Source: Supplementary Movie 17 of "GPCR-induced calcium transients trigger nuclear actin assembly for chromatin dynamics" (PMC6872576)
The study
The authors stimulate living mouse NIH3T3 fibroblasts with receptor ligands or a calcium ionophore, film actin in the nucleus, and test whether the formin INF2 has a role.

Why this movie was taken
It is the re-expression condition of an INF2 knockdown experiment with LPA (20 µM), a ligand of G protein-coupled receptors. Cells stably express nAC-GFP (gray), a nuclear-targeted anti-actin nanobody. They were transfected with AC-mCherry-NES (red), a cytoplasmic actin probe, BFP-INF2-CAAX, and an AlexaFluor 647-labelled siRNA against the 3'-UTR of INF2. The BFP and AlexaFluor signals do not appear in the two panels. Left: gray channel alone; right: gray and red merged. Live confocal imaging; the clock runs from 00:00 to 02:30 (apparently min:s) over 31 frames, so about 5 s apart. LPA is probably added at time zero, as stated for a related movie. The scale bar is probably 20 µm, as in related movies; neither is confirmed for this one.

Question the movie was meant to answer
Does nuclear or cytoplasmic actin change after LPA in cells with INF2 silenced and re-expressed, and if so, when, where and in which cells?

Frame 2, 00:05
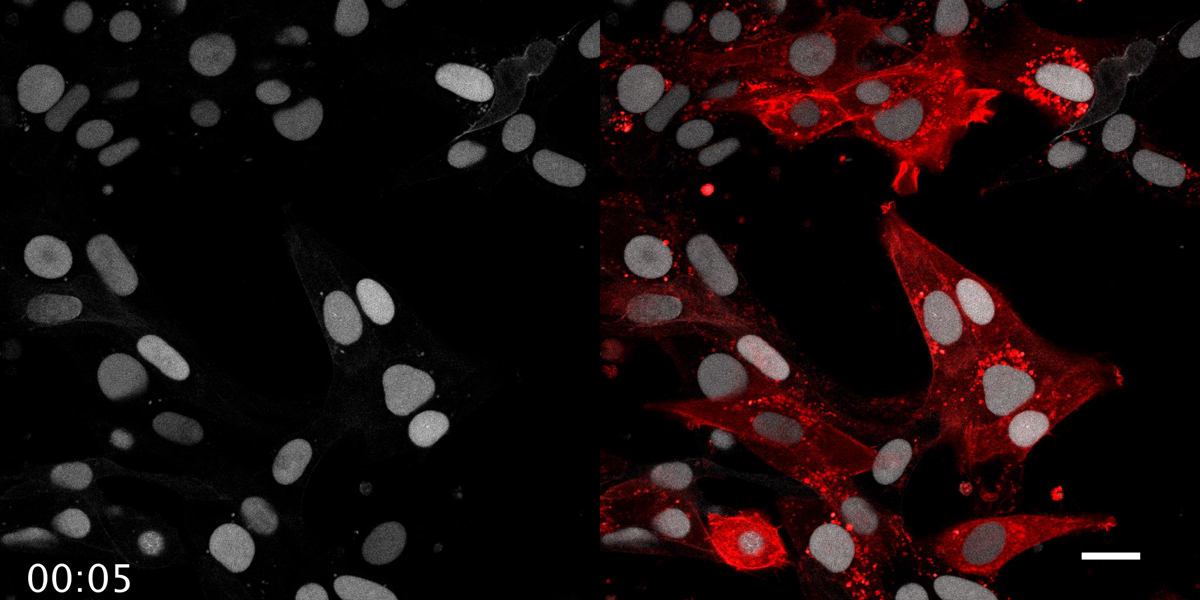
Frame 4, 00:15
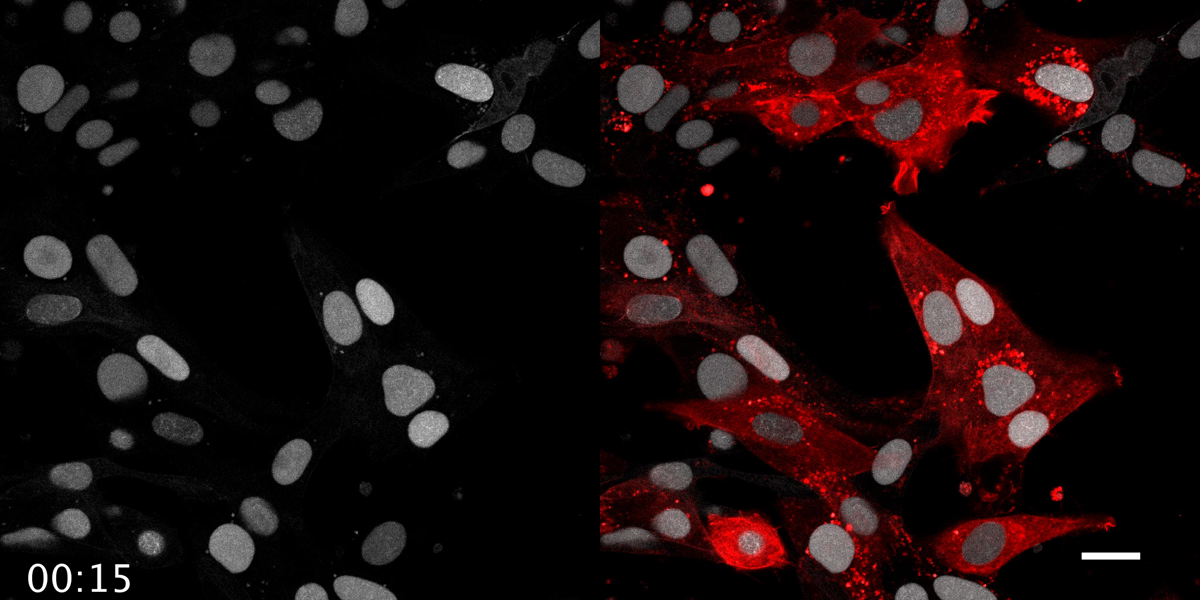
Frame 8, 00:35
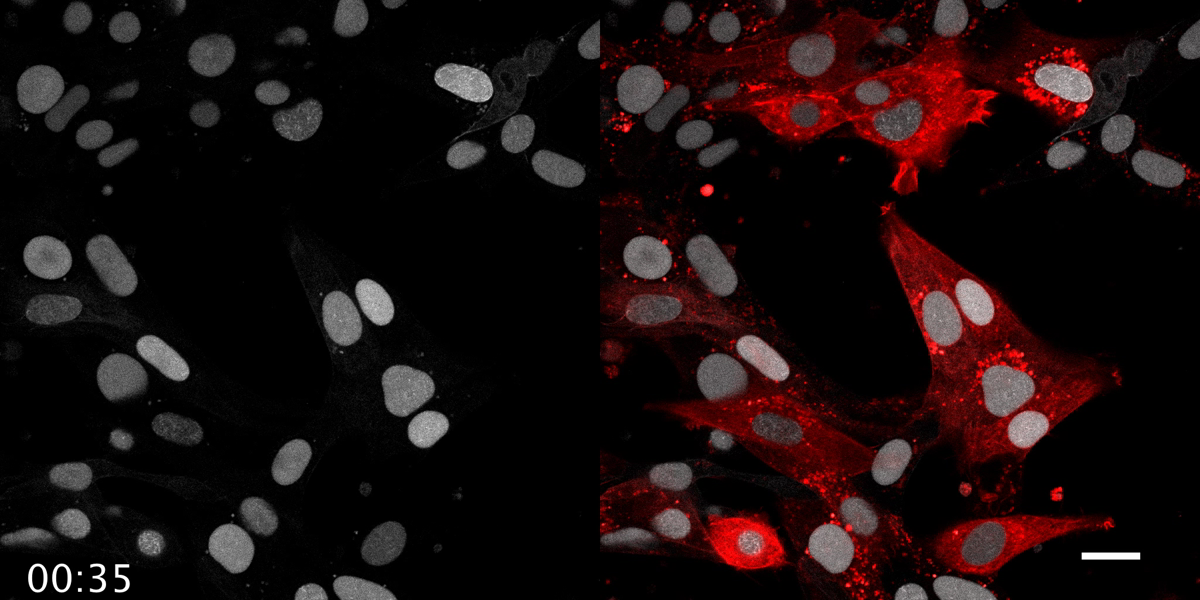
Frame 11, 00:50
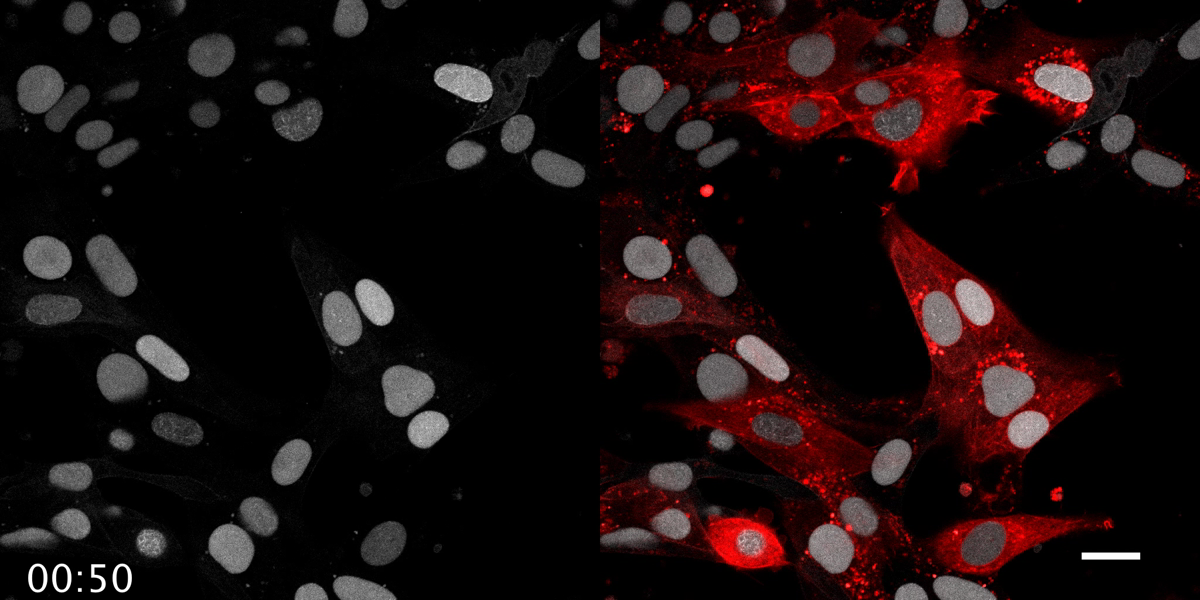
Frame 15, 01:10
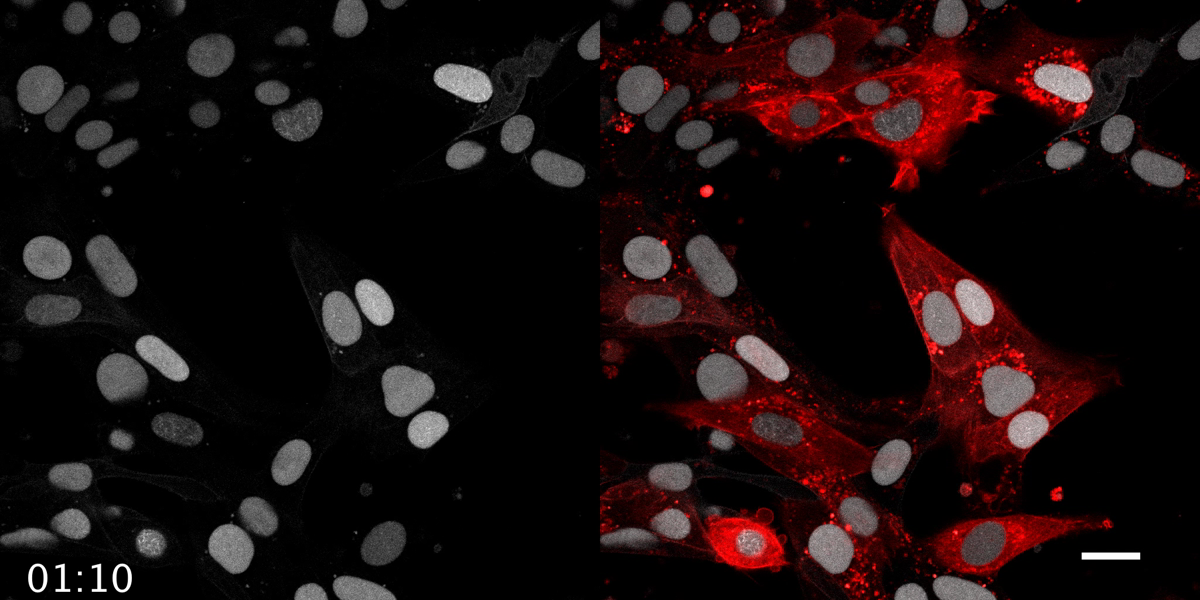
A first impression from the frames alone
Cytoplasmic actin resets without nuclear assembly in some cells. Seen: fibres of the wedge-shaped pair fade into AC-mCherry-NES haze from 00:05 to 00:15 and return by about 02:10, but their nuclei gain no grains, only the specks present at the start. The bean-shaped nucleus becomes grainy and clumped during the same stimulus. Inference: the cytoplasmic reset is not sufficient for nuclear actin assembly, so the nucleus may have a separate gate, such as nuclear calcium, INF2 at the inner nuclear membrane, or available actin monomer. The brighter nAC-GFP background in the wedge nuclei could also hide weak filaments.

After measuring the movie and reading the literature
One of four wedge nuclei clearly responds
After the stimulus, actin in a wedge-shaped group of four mouse fibroblast nuclei's cytoplasm became hazy and then fibrous again; one of the four nuclei clearly turned grainy, while the other three changed no more than nuclei in cells lacking the actin-building protein INF2, and the cause is untested.

What is missing comes first: no z-stack, no calcium signal and no per-cell INF2 measure exist for this movie, so a separate nuclear gate cannot be tested here.

When fibroblasts sense LPA, calcium rises and INF2 briefly rebuilds actin. The first reader saw the cytoplasmic half of this in a wedge-shaped group, without the nuclear half.

The cytoplasmic change is real. Edge contrast drops from 2.43 to about 2.0 within 10 s, stays low about 45 s, and is restored by 01:10, not 02:10. It is mostly rising haze: the fibre peak falls only about 6%. A focus step coincides with its start, but sharpness is steady through the plateau.

The wedge holds four nuclei. One of four, the triangular one, becomes grainy at frames 3-9 and smooths again by frame 12, against the reader's account. It also shows the least fibre loss of the four (0.90). The other three score 1.49, 1.88 and 1.95%, below the siINF2 90th percentile of 1.99%. The bean's variance rises about twenty- to thirty-fold. Injecting its pattern shows that a bean-sized response would have been detected in the wedge; a third to a half of it would not be told apart from what is recorded.

Counting cells, 5 of 19 in this movie (5 of 9 resetting cells) lose fibre texture without a nuclear signal. Two lie just under the threshold. The class is 0 of 17 in siCtrl and 0 of 27 in CRISPR control, but only 6 cells there reset; it is 0 of 19 in siINF2 and 4 of 21 in INF2 knockout. The knockout count means that the fibre cut-off has false positives or catches INF2-independent change. The opposite mismatch is commoner: 28 of 38 nuclear responders show no >20% fibre loss. Amplitude correlates with neither fibre loss nor brightness in 63 cells. A looser cut gave a correlation with fibre loss, so I claim none.

Supplementary Fig. 2F shows this field's hidden channels: by eye, modest BFP-INF2 surrounds all four wedge nuclei. Total lack of rescue is therefore unlikely.

Fig. 3f already scores roughly 30% of rescued cells negative, and nuclear calmodulin inhibition lowers nuclear assembly. The reversible cytoplasmic reset is known, as is a SUN2 requirement. Only the per-cell pairing is left as new, in one movie. Variable nuclear response, cause unknown, is my reading; the gate is unproven.

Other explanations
1) Separate nuclear gate (nuclear calcium, INF2 at inner membrane, monomer): about 10%. For: n19, n21, n26 lose as much fibre texture as the bean's cell (0.66-0.74 against 0.74) with nuclear signal below threshold; 5 of 9 resetting cells here. Against: 0 of 6 resetting cells in Movies 15 and 10; two of the five (1.88, 1.95) lie just under 1.99; 4 of 21 KO cells fall in the same class. No calcium or nuclear INF2 readout.
2) Weak filaments hidden by bright probe or lying outside the single plane: about 20%. For: the two strongest responders are dim (54 and 78 grey), wedge nuclei are 122-167; responses up to about a third to a half of the bean's are not excluded. Against: no correlation of amplitude with brightness (rho -0.17, p 0.17); bright n5 (156) scores 3.9%.
3) Focus step and noisy scoring making the class: about 10%. For: step at frames 1-2; KO false positives; n26 does not return. Against: haze lasts about 45 s and recovers with steady sharpness.
4) No rescue INF2 in the wedge: unlikely. BFP-INF2 is visible, modest, around all 4 nuclei by eye. INF2 level alone does not predict response: n10, in the brightest upper INF2 cell, stays at 1.3%, though it is dim and perhaps out of plane.

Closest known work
Nearest: PMC6872576 (source, opened): same cells and probes, incomplete nuclear penetrance, nuclear calmodulin requirement; no per-cell pairing with the cytoplasmic reset. PMC5140269 (Wales 2016, opened, passages): calcium-triggered, INF2-dependent cortical loss with ER/perinuclear polymerisation, reversing within minutes, like the haze and return here; passages read do not treat intranuclear filaments. PMC11549082 (SUN2-INF2, opened, passages): nuclear assembly needs SUN2 at the envelope and cites CaAR; passages read give no per-cell uncoupling. Not opened, abstracts only: PMC10171864 (separable nuclear and cytoplasmic Arp2/3 actin in T cells), PMC12868199 (perinuclear rim). What is left as new: only a per-cell pairing of fibre loss with nuclear texture, 5 of 19 cells in one movie, unconfirmed in controls.

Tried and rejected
My first draft called the wedge nuclei 'weak, not absent' and graded; withdrawn, because 3 of 4 lie below the siINF2 90th percentile and no dose relation is shown. It also left out the KO class (4 of 21) and the 28 of 38 responders without fibre loss. First texture metric was dominated by edges and was replaced. Correlation with fibre loss changed with the red cut-off and is not claimed. A stricter transient score crashed without output. KO analysis was missing in a check and rerun on 24 frames. The cut-offs (0.8, 1.99%) were chosen after seeing data; 1.99% is the 90th percentile of only 19 cells, two of which (3.3, 4.9%) exceed it. Cells in a field are not independent; one movie per condition.

